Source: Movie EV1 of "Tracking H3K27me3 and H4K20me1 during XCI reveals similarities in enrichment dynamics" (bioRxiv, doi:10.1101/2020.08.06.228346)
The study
The authors build a genetically encoded probe for the histone modification H3K27me3 and use it, with other live labels, to study chromatin in female mouse cells, where one X chromosome is inactivated. H3K27me3 is a PRC2-dependent repressive mark already known to be enriched on the inactive X.

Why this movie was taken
It is part of testing the new probe in living cells. The cells are MC12, a mouse teratocarcinoma line made up of a mixture of diploid and tetraploid female cells carrying one or two inactive X chromosomes. They stably express the H3K27me3-mintbody, a single-chain antibody fragment fused to the green fluorescent protein sfGFP and shown here in greyscale; brighter means more probe. There is one panel and no separate DNA label. Each frame is a maximum intensity projection of 7 confocal planes 2 µm apart, one frame every 15 min. The printed clock (hh:mm) runs from 00:00 to 27:45. No scale bar is given.

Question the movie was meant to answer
Where is the mintbody signal in living cells, and what happens to its distribution over time and through the cell cycle?

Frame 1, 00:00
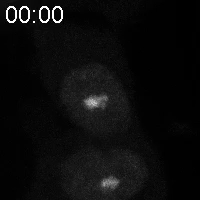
Two MC12 cells are in interphase, and in each nucleus the H3K27me3-mintbody concentrates on one compact territory, almost certainly the inactive X chromosome (Xi). In female mammalian cells, Xist RNA coats one X and silences it, and PRC2 trimethylates H3K27 along it, so the Xi carries a far denser array of this mark than the other chromosomes. The mintbody is a small antibody fragment that probably binds and releases within seconds to minutes, as related probes do, so its brightness should report local H3K27me3 density without locking the mark in place.

The rest of each nucleus holds a faint, fairly even haze, which mixes unbound probe with probe on scattered H3K27me3 elsewhere; the cytoplasm is dimmer still. The smooth nuclear outlines and the probe's retention inside them indicate intact envelopes and no mitotic condensation. The upper cell's territory is elongated and lumpy, with a denser part and a weaker extension, suggesting uneven marking or folding along the chromosome. One territory per nucleus fits a single Xi and probably diploid cells, although two Xi lying together would look alike in projection, and the lower nucleus is partly cut off. Without a DNA label, Xi identity rests on prior knowledge. The test now is whether this enrichment persists through interphase, mitosis and into daughters.

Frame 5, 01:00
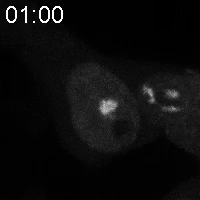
The central cell stays in interphase and keeps H3K27me3 concentrated on a single presumed Xi, while the shape of that territory keeps changing. It goes from elongated to a dense spot with a weaker lobe, extends a thin tail at 00:45, and is compact again at 01:00. Such reversible changes within 15 minutes favour folding, stretching or rotation of the chromatin over gain and loss of the mark. They also make folding or orientation a better explanation for the early lumpiness than fixed uneven marking.

A rounded region in the same nucleus now excludes the probe. It is probably a nucleolus, brought into clearer view as the nucleus elongates and turns.

The cells are motile, and a neighbour has moved alongside with three separate enriched bodies. That fits a tetraploid cell with two Xi, one looking split, but overlapping nuclei or an extra marked chromosome are possible. Its probe haze gives no clear sign of mitosis.

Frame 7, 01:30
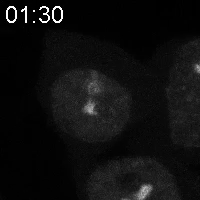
The central cell remains in interphase with its envelope intact, but its H3K27me3-rich territory has opened from one compact mass into two unequal parts. At 01:15 it is a two-lobed body joined by a bridge and reaching toward the nuclear edge; by 01:30 the lobe nearer the edge is diffuse and much weaker, while the inner one stays compact. Removing or diluting the mark this strongly in 15 minutes is unlikely, so the weak lobe has probably unfolded, or partly left the imaged depth as the nucleus rounded and turned. Two touching Xi that are separating would look similar, so my earlier leaning toward a single Xi in a diploid cell is less secure.

In the neighbour with three bodies, the enriched chromatin at 01:15 lies in and around a small rounded compartment beside a larger faint one, which favours a lobed nucleus or overlapping nuclei; it then largely leaves view. Another interphase cell entering below has a rod-like enriched territory and a probe-poor, probably nucleolar region.

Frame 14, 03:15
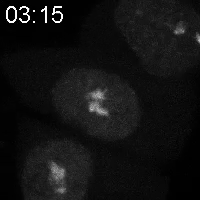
The central cell stays in interphase, and its H3K27me3-rich chromatin persists while being repeatedly rearranged. The weak outer lobe joins the inner one as a rod at 01:45, and by 02:00 it is as compact and bright as its partner. It then stretches toward the nuclear edge, turns diffuse, curves around a small probe-poor spot at 03:00, and lies almost against the inner body by 03:15. Recovery this fast supports unfolding or a change in depth, not loss of the mark.

Two bodies that part and meet again fit two neighbouring Xi in a tetraploid cell, or one Xi with two flexible domains; Hi-C in other mouse cells shows such a bipartite Xi. The inner body borders the probable nucleolus at 01:45, a common Xi location in other cells.

The lower neighbour's rod bends, thickens, then shows a smaller detached-looking part, so this flexibility is not peculiar to one nucleus. No cell shows mitotic condensation or envelope breakdown, so the mitotic question stays open.

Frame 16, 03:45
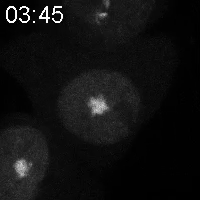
The central cell has brought its two H3K27me3-rich bodies together. At 03:30 they touch, with a small piece to one side, and by 03:45 they form one compact mass with ragged projections. The nucleus rounds up over the same interval, so rotation that stacks the bodies in depth could produce this as well as true contact; a projection cannot separate the two. Reunion after hours of partial separation fits a flexible two-part Xi, but two neighbouring Xi remain possible.

The lower neighbour does much the same: its marked chromatin loops around a probe-poor spot at 03:30, then gathers into a dense body with a tiny satellite. Compaction in both cells could be coincidence.

Nuclear rounding can precede mitosis, but here the central cell's faint cytoplasm stays broadly spread, the probe stays nuclear, and a probe-poor, probably nucleolar region shows beside the marked mass. The cell is therefore most likely still in interphase, with the mark retained.

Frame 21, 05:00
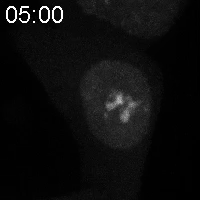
The central cell's H3K27me3-rich chromatin stays gathered through 04:15, then reopens quickly, so the compaction was a passing arrangement. It lengthens by 04:30, spreads into lobes joined by thin bridges at 04:45, and by 05:00 forms two similar rod-like bodies lying side by side with a small satellite. Each body is dimmer than the compact mass. Because a maximum projection does not add stacked layers, this favours real loosening, with the same mark spread over more space, although a shift in depth could contribute.

The near-equal rods raise the chance of two neighbouring Xi in a tetraploid cell, but two domains of one Xi remain possible. Prophase condensation can also produce rods, but dimming, an even nuclear haze and a spread, tapering cell argue against it. The nucleus becomes oval as the cell narrows, so migration forces may be reshaping or turning it.

The lower neighbour's marked mass stays compact until it leaves view, so the two cells' rearrangements are not synchronized.

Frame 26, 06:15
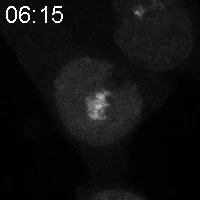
The central cell gathers its two marked bodies together again while its nucleus flexes, with H3K27me3 enrichment retained throughout. The rods meet as a four-lobed mass by 05:15, become three-pronged at 05:45, and form one knotted cluster by 06:15, with a small streak apart at 06:00. Near-equal rods that rejoin within 15 minutes still fit either two touching Xi or two domains of one Xi.

The nucleus itself is now clearly pliable: it is indented at 05:15, rounded at 05:30, and deeply notched by 06:15, with the marked mass near the notch's inner end. Cytoskeletal forces during migration probably fold the envelope and help move this chromatin; envelope attachment is possible but untested. Some probe-poor areas I called nucleolar could instead be folds, especially the one near the nuclear edge at 05:45–06:00.

A neighbour's marked chromatin also changes from a tailed spot to two separated parts and back to a compact spot. No cell shows mitosis.

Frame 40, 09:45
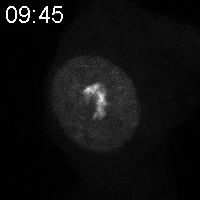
The central cell stays in interphase and keeps H3K27me3 on the same chromatin while that chromatin passes through very different folds and gains signal. The cluster becomes a diffuse mass tethered to a dense spot (06:45), regathers with a tail and a tiny satellite (07:30), then opens around a probe-poor gap (08:30). By 09:15 it is three bright beads in a row, and by 09:45 one continuous hook. Going from two parts to three and then one shows that counting bodies cannot count Xi. Linked, flexible domains along one Xi explain this simply, but two Xi touching end to end still fit.

Between 07:45 and 09:15 the territory's peak over the haze rises by about half and its total signal by more, without shrinking, while the haze is steady. Packing alone should not do this. More of the Xi may lie within the imaged planes, or more probe may be bound as the mark accumulates; a single label cannot decide.

The envelope's deep notch shifts, then is gone by 07:30, so it was a reversible fold. The nucleus later elongates with the beads roughly along its long axis, and both turn the same way by 09:45. Whole-nucleus turning, probably cytoskeleton-driven, therefore likely explains part of the motion, while the bead-to-hook change suggests internal bending or tilting in depth.

Neither the smooth envelope nor the haze suggests mitotic entry.

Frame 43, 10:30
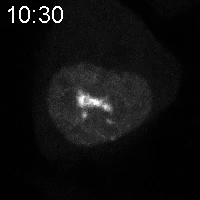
The central cell's nucleus rocks within the cell and carries its H3K27me3-rich chromatin with it. Between 10:15 and 10:30 the nuclear long axis and the marked arc swing the same way by roughly 40–50°, so whole-nucleus movement explains much of the territory's displacement. The swing is opposite in sense to the turn seen up to 09:45, so this is a back-and-forth motion, not one continuing rotation; shifting cytoskeletal forces on the nucleus probably drive it. The nucleus also gains a shallow indentation and faint internal lines, probably envelope folds.

The marked chromatin bows at 10:00, thickens into a hook at 10:15 and becomes a nearly straight bar by 10:30. A small marked piece near one end persists from 10:00, and a faint one at the other end becomes distinct by 10:30. They are probably parts of the Xi joined by weakly marked or out-of-depth chromatin, though separate H3K27me3-rich regions are possible. The arc and pieces partly surround the same probe-poor area, fitting a nucleolar neighbour. Its signal hardly changes as hook becomes bar, so this is a change of shape and not new methylation. The intact nuclear outline still indicates interphase.

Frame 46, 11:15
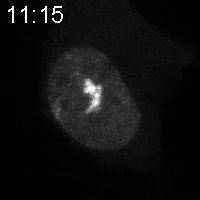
The central cell draws its scattered H3K27me3-rich pieces into one connected territory while its nucleus lengthens and swings back. By 10:45 the small piece off the far end of the bar appears to have joined it as an arm, and the other lies against the opposite end, supporting the view that both belong to the same marked chromatin. A separate branch also rises from the bar at 10:45. It shortens into a Y by 11:00, and by 11:15 the territory is a dense lobe with a curved, tapering tail.

Three or more ends do not fit a simple unbranched string, so the Xi may be looped or folded back on itself, or two Xi may be crossing in projection.

The marked territory and the nucleus's long axis tilt together by about 60° from 10:30 to 11:15, undoing the swing of the previous interval. The nucleus is therefore rocking, with its Xi carried along, but the branching needs local rearrangement or tilt in depth. The nuclear indentation flattens, while a weakly marked patch grows at the opposite edge, probably an envelope fold or peripheral heterochromatin. The intact nucleus and spread cytoplasm still indicate interphase.

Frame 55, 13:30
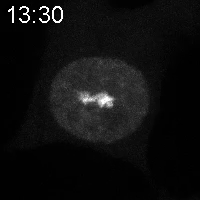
The central cell remains in interphase and keeps its H3K27me3-rich chromatin as one connected territory for over two hours, while that territory bends and swings. At 11:30 its tail curves along the rim of a round, probe-poor body, and by 12:00 the whole territory is a rod ending beside it. The same end abuts this body again at 12:15–12:30 and 13:00–13:15, although the body is indistinct at 11:45, 12:45 and 13:30. This is the clearest sign yet that the presumed Xi borders a nucleolus, although overlap in depth could mimic contact.

The rod then thickens into two joined lobes, lies crosswise at 12:45, tilts back by 13:00 and is crosswise again as a dumbbell by 13:30. The nucleus reshapes from oval to blunt-cornered, then lopsided, then round, so its motion remains rocking and flexing, probably under cytoskeletal forces. Faint strands reach from the territory at 12:00 and 12:45; these may be thin chromatin extensions or envelope folds. The weak peripheral patch has largely gone by 12:00, favouring a transient fold.

Despite the nuclear rounding, the cytoplasm stays spread and tapering, with no sign of mitosis.

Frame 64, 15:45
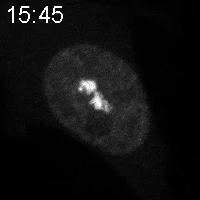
The central cell, still in interphase, keeps one end of its H3K27me3-rich chromatin beside the nucleolus while the rest refolds. From 13:45 on, the same end lies near the round, probe-poor body it already bordered at 11:30. It broadens into a foot along the rim at 15:30 and lies slightly off it by 15:45; the nucleolus is hard to see at 14:45. With gaps, the neighbour relationship has lasted about four hours through nuclear reshaping. A brief overlap in depth is therefore unlikely, but neighbouring structures can stay together without a tether.

The territory straightens from a dumbbell to a rod by 14:15, bends, shortens into two lobes at 15:00, stretches into an S by 15:30, and narrows to a thin neck by 15:45. Because the neck recurs near the middle, it may be a flexible hinge between two Xi domains, though two touching Xi remain possible.

The territory swings with the nuclear long axis by 14:15, then largely holds that tilt as the nucleus rounds, briefly notches and elongates again. Whole-nucleus turning therefore explains the early swing, and local folding or depth tilt the later changes.

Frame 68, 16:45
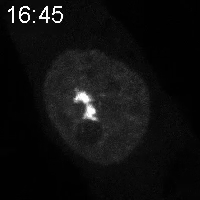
The central cell, still in interphase, keeps its H3K27me3-rich chromatin as two lobes joined by a thin neck for this whole hour, even as each lobe refolds. The outer lobe goes from hooked to blocky, is forked by 16:30, then arches again. The lobe nearer the nucleolus compacts, turns angular, then splays. A neck that persists while the lobes change fits a flexible hinge between two domains of one Xi, but it would also fit two touching Xi.

The nucleolus-facing end lies along the rim at 16:15 and ends in a broad foot there by 16:45, although the rim is hard to see at 16:00. As the nucleus rounds, then turns to a steeper long axis, the lobes and nucleolus swing with it. This extends their association, with gaps, to about five hours, though being carried together does not prove tethering.

The lobes are brighter but smaller at 16:45 with similar total signal, so compaction explains this without new methylation. The nucleus has meanwhile roughly doubled its projected area since the first hours. That fits growth through the cell cycle, although flattening would also enlarge its outline.

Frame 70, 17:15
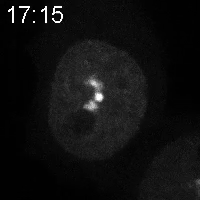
The central cell, still in interphase, splits its nucleolus-facing lobe of H3K27me3-rich chromatin into a dense core and a looser foot. By 17:00 the foot along the nucleolar rim is pale and diffuse while the core stays bright. By 17:15 the core is a compact round bead, and the outer lobe has also spread and dimmed. The nuclear haze changes little, so general fading is unlikely. Local unfolding explains this better than loss of the mark in 15 minutes, though parts slipping between the widely spaced focal planes could contribute.

Two rigid lobes around one hinge now look too simple: as with the three beads at 09:15, the presumed Xi probably has several segments that loosen independently, though two touching Xi are not excluded.

As the nucleus swings more upright, the chain bends into an arc, but its foot stays beside the nucleolus, extending their association to nearly six hours since 11:30. A neighbour with a marked spot enters view.

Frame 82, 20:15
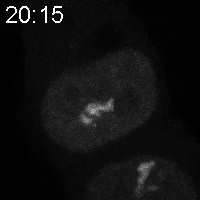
The central cell turns its whole nucleus through about 120° net in three hours, with a brief back-swing at 18:00, carrying the H3K27me3-rich chromatin and nucleolus round together. A second probe-poor region, probably another nucleolus, is clear opposite the first from 18:15 and swings the same way. Simple rocking, as at 13:30, therefore does not describe this interval; cytoskeletal forces probably sustain the turning.

The loose chain regathers into a bright, continuous arch by 17:45, confirming that the mark was not lost. Between 18:00 and 19:00 its brightness falls to about half and its total signal to about a third, and by 20:15 neither has returned. The haze is steady, the nucleolus stays clear and a neighbour's marked body is as bright at 20:15 as at 18:00, so bleaching or weaker illumination is unlikely. The arch spreads only slightly, so loosening within the plane cannot account for this. A lasting shift in depth, loosening along the viewing axis or reduced probe binding remain possible. Replication would dilute mark density but should not remove this much total signal. The arch then becomes a zigzag, and by 20:15 an outer piece has nearly separated.

The nucleolus-facing end stays at the rim throughout, extending their association to nearly nine hours, though slow-moving chromatin could remain there untethered.

A neighbour's marked chromatin is a rod with a small side piece by 20:15. Intact nuclei indicate interphase in both cells.

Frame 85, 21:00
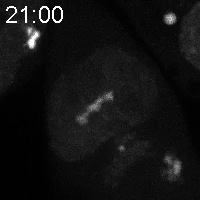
The lower neighbour has entered mitosis, the first clear case here, and its presumed Xi keeps H3K27me3 as it condenses. At 20:30 the even nuclear haze has broken into faint, separate chromosome-like bodies around a sharper, brighter rod, fitting prometaphase after envelope breakdown. The mintbody therefore still binds mitotic chromatin, weakly on the other chromosomes and strongly on this one. Its nucleus at 20:15, which I called interphase, was more likely in late G2 or prophase.

The rod swings and lengthens by 20:45, probably moved by spindle microtubules, with a weaker stretch near one end. By 21:00 only faint bands, one bright spot and a more distant bright cluster remain; sister separation is possible, but drift or a depth change prevents a firm link.

The central cell stays in interphase. Its marked chain straightens, becomes beaded, then forms a continuous bar, one end still beside the nucleolus. Its nucleus stands out less from the cytoplasm, perhaps from refocusing.

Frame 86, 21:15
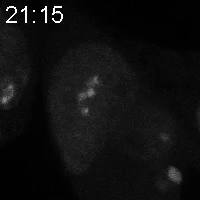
The central cell, still in interphase, breaks up its continuous bar of H3K27me3-rich chromatin within 15 minutes into a touching pair of beads, a looser lobe beyond them and a detached spot. The nucleus lengthens and narrows to a taper meanwhile, so migration forces may be bending or stretching the territory, with connecting stretches too loose or too deep to show. Such fragments have rejoined repeatedly, so separate chromosomes or loss of the mark are less likely. The nucleolus is no longer clear, so the association cannot be judged here.

Where the mitotic neighbour lay, the faint chromosome-like bands have given way to a weak rounded haze holding one marked spot. That would fit a daughter nucleus reforming with its mark inherited, but no division was followed and it could be another cell. The smoother, compact oval body beyond may be condensed chromatin or a dying-cell fragment; its identity is unclear.

The cell on the opposite side shows a dimmer, looped territory, but after so large a displacement it may not be the same nucleus.

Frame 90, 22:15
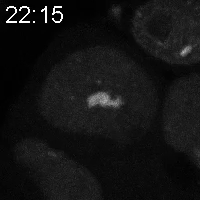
The central cell, still in interphase, reassembles its H3K27me3-rich beads into one territory. The detached spot meets the chain by 21:30, showing that the 21:15 fragments were parts of one arrangement and not lost chromatin. The territory shortens at 22:00 with one dim lobe, then by 22:15 is abruptly thicker and brighter, with about twice the total signal. New methylation that fast is unlikely, and compaction alone would make it smaller, not larger. More of it has probably turned or moved back into the imaged planes. The nucleus changes from tapered to kidney-shaped to a broad oval, so a change in its shape or tilt may contribute. Late G2 is possible, but its even haze and spread cytoplasm show no mitotic entry.

Another cell that enters view has coarse, granular probe signal around a dark centre, with its presumed Xi a compact peripheral rod. This suggests early mitotic condensation around a nucleolus, though interphase or prometaphase is possible.

Two nuclei, each with a marked region, lie together below at 21:45; they could be daughters, but their origin was not followed.

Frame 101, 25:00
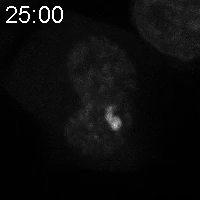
The central cell may be approaching mitosis, its nuclear chromatin having changed character by 25:00. The smooth, even probe haze, still present at 24:30, has become faint and mottled within a two-lobed outline with a waist. Prophase condensation, or early prometaphase if the envelope has opened, would gather weakly marked chromosomes into patches; deep folding of the envelope could look similar, and no separate chromosomes can be resolved.

H3K27me3 enrichment persists on the presumed Xi throughout. Until 24:30 this was familiar interphase flexing: the territory dimmed and recovered, bent, and stretched into a long, thin, continuous arch as the nucleus turned and deformed. By 25:00 it is a short, bright, two-part body beside the waist. Mitotic compaction fits, but earlier compact states reopened, so the next frames must decide.

The granular neighbour, if the same cell, keeps its coarse texture around a dark centre through 24:30 without dividing, so my suggestion of early mitosis there now looks unlikely; nucleolus-associated interphase chromatin fits better.

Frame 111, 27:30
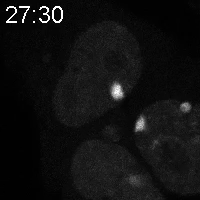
The central cell divides, and each daughter receives one rod of H3K27me3-rich chromatin, so the mark on the presumed Xi passes through mitosis, as also reported for purified mitotic Xi (PMC12431858). By 25:15 the cell is round with no nuclear outline, and weakly marked, condensed chromosomes lie scattered beside one bright, curved rod, fitting prometaphase. At 25:30 two bright rods meet end to end between chromosome groups. They are most likely sister chromatids of one Xi separating in anaphase with their arms trailing, since by 25:45 each daughter holds one. This confirms that the cell was entering mitosis at 25:00 and makes my two-Xi alternative less likely, though close partners could still merge in projection.

Both daughters have probe-retaining nuclei by 26:00, and the upper one's Xi has shortened to a compact body at the nuclear edge. It then fades at 26:30, 27:00 and 27:15 but is bright at 26:45 and 27:30. Coming and going this fast over a steady haze points to movement in depth, not loss of the mark.

The lower daughter's Xi at 26:00 lies at the nuclear edge facing its sister, with a thin, weakly marked tail beyond the outline. From 26:15 a faint round body sits near that place, perhaps a micronucleus or bleb, though a cell fragment is possible. Its nucleus later shows only a weak marked body.

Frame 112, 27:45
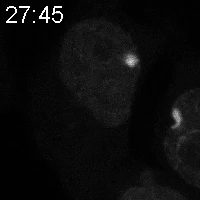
The upper daughter, two hours after division, keeps H3K27me3 concentrated on a single compact Xi as its whole nucleus turns. The long axis, nucleolus and marked body swing the same way by roughly 45–60° in 15 minutes, so rotation, probably cytoskeletal, explains most of the Xi's movement. The Xi stays at the nuclear edge, away from the clearest nucleolus; the mother's nucleolar association is therefore not evident here yet. Its slight dimming and rounding fit tilt or depth.

The neighbour's peripheral body changes from a wedge to a longer, curved rod, showing the same flexibility. Its second marked body, seen at 27:30, has probably moved out of view; two could mean two Xi in a tetraploid cell, but the curved internal line also allows overlapping nuclei.

The faint round body has travelled with the lower nucleus, which favours a micronucleus or bleb over loose debris.

Overall, H3K27me3 enrichment persisted through interphase remodelling, mitosis and early daughter interphase.

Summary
In MC12 cells the H3K27me3-mintbody reports a dense repressive domain, presumably the Xist-coated, PRC2-methylated Xi, above a faint nuclear haze of free probe and probe on sparser marks. The central cell kept this enrichment through about 25 h of interphase while the territory refolded repeatedly. It was compact at 00:00, two rods at 05:00, a dumbbell at 13:30 and a long bar at 21:00. Pieces that parted kept rejoining, so folding and depth changes explain these shapes better than gain and loss of methylation. More slowly, the nucleus roughly doubled its projected area by about 17:00, and the Xi signal rose between 07:45 and 09:15, stayed high, then fell between 18:00 and 19:00. The nucleus rocked (10:15–11:15) and later turned about 120° (17:15–20:15), carrying the Xi with it. A neighbour probably entered mitosis at 20:30 with one chromosome strongly marked. The central cell showed mottled chromatin at 25:00, one marked rod among condensed chromosomes at 25:15 and two rods at 25:30, one in each daughter by 25:45. Both daughters had nuclei by 26:00, and the upper one kept a compact peripheral Xi to 27:45.

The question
The movie answers this partly. It shows clearly that the probe is nuclear and concentrates on one or a few compact bodies (00:00, 13:30), and that this enrichment persists while its shape changes (05:00, 21:00). Inheritance through mitosis is well supported by 25:15–26:00, when both daughters hold a marked body, but in one followed division, and only the upper daughter was followed well afterwards. Without a DNA or Xist label, the bodies' identity as Xi is inferred, and body number does not reveal Xi number. S phase and G2 cannot be identified. Projection, 2 µm plane spacing, 15 min intervals and clipping of the brightest Xi pixels prevent reliable measurement of H3K27me3 amount: the daughter's Xi almost vanishes at 26:30 and 27:00–27:15, then returns at full brightness.

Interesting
1. The presumed Xi repeatedly separates into lobes joined by a neck (13:30, 15:45–16:45), or into several beads (09:15). It may contain flexible domains, perhaps with a hinge near Dxz4, which the bipartite Xi of mouse cells requires (PMC5899087). Confidence is high for shape change and low for the hinge. Test: label loci either side of Dxz4, image rapidly in 3D, and delete Dxz4.

2. One end of the territory lay beside a probable nucleolus from about 11:30 to 21:00, with gaps when the nucleolus was unclear, yet the daughter's Xi lies away from the clearest nucleolus at 27:45. Firre helps hold the Xi there in mouse fibroblasts (PMC4391730), and Xi overlaps nucleolar regions more often while replicating (PMC6484225), so attachment may depend on cell-cycle stage. Slow chromatin movement could also keep neighbours together. Confidence is moderate for proximity, low for tethering. Test: add nucleolar and cell-cycle markers, and deplete Firre.

3. The Xi signal rose by about half or more over a steady haze (07:45–09:15) and fell to half its brightness or less by 19:00, staying lower until mitosis. Other cells replicate the Xi within a few hours in late S (PMC10442229) and restore H3K27me3 gradually, mostly after mitosis (PMC6202308). Replication halves mark density but not total, so it does not simply explain the fall; depth or probe binding may. Confidence is high that the signal changed, low for cause. Test: add PCNA and total H3 labels and image finely spaced 3D stacks.

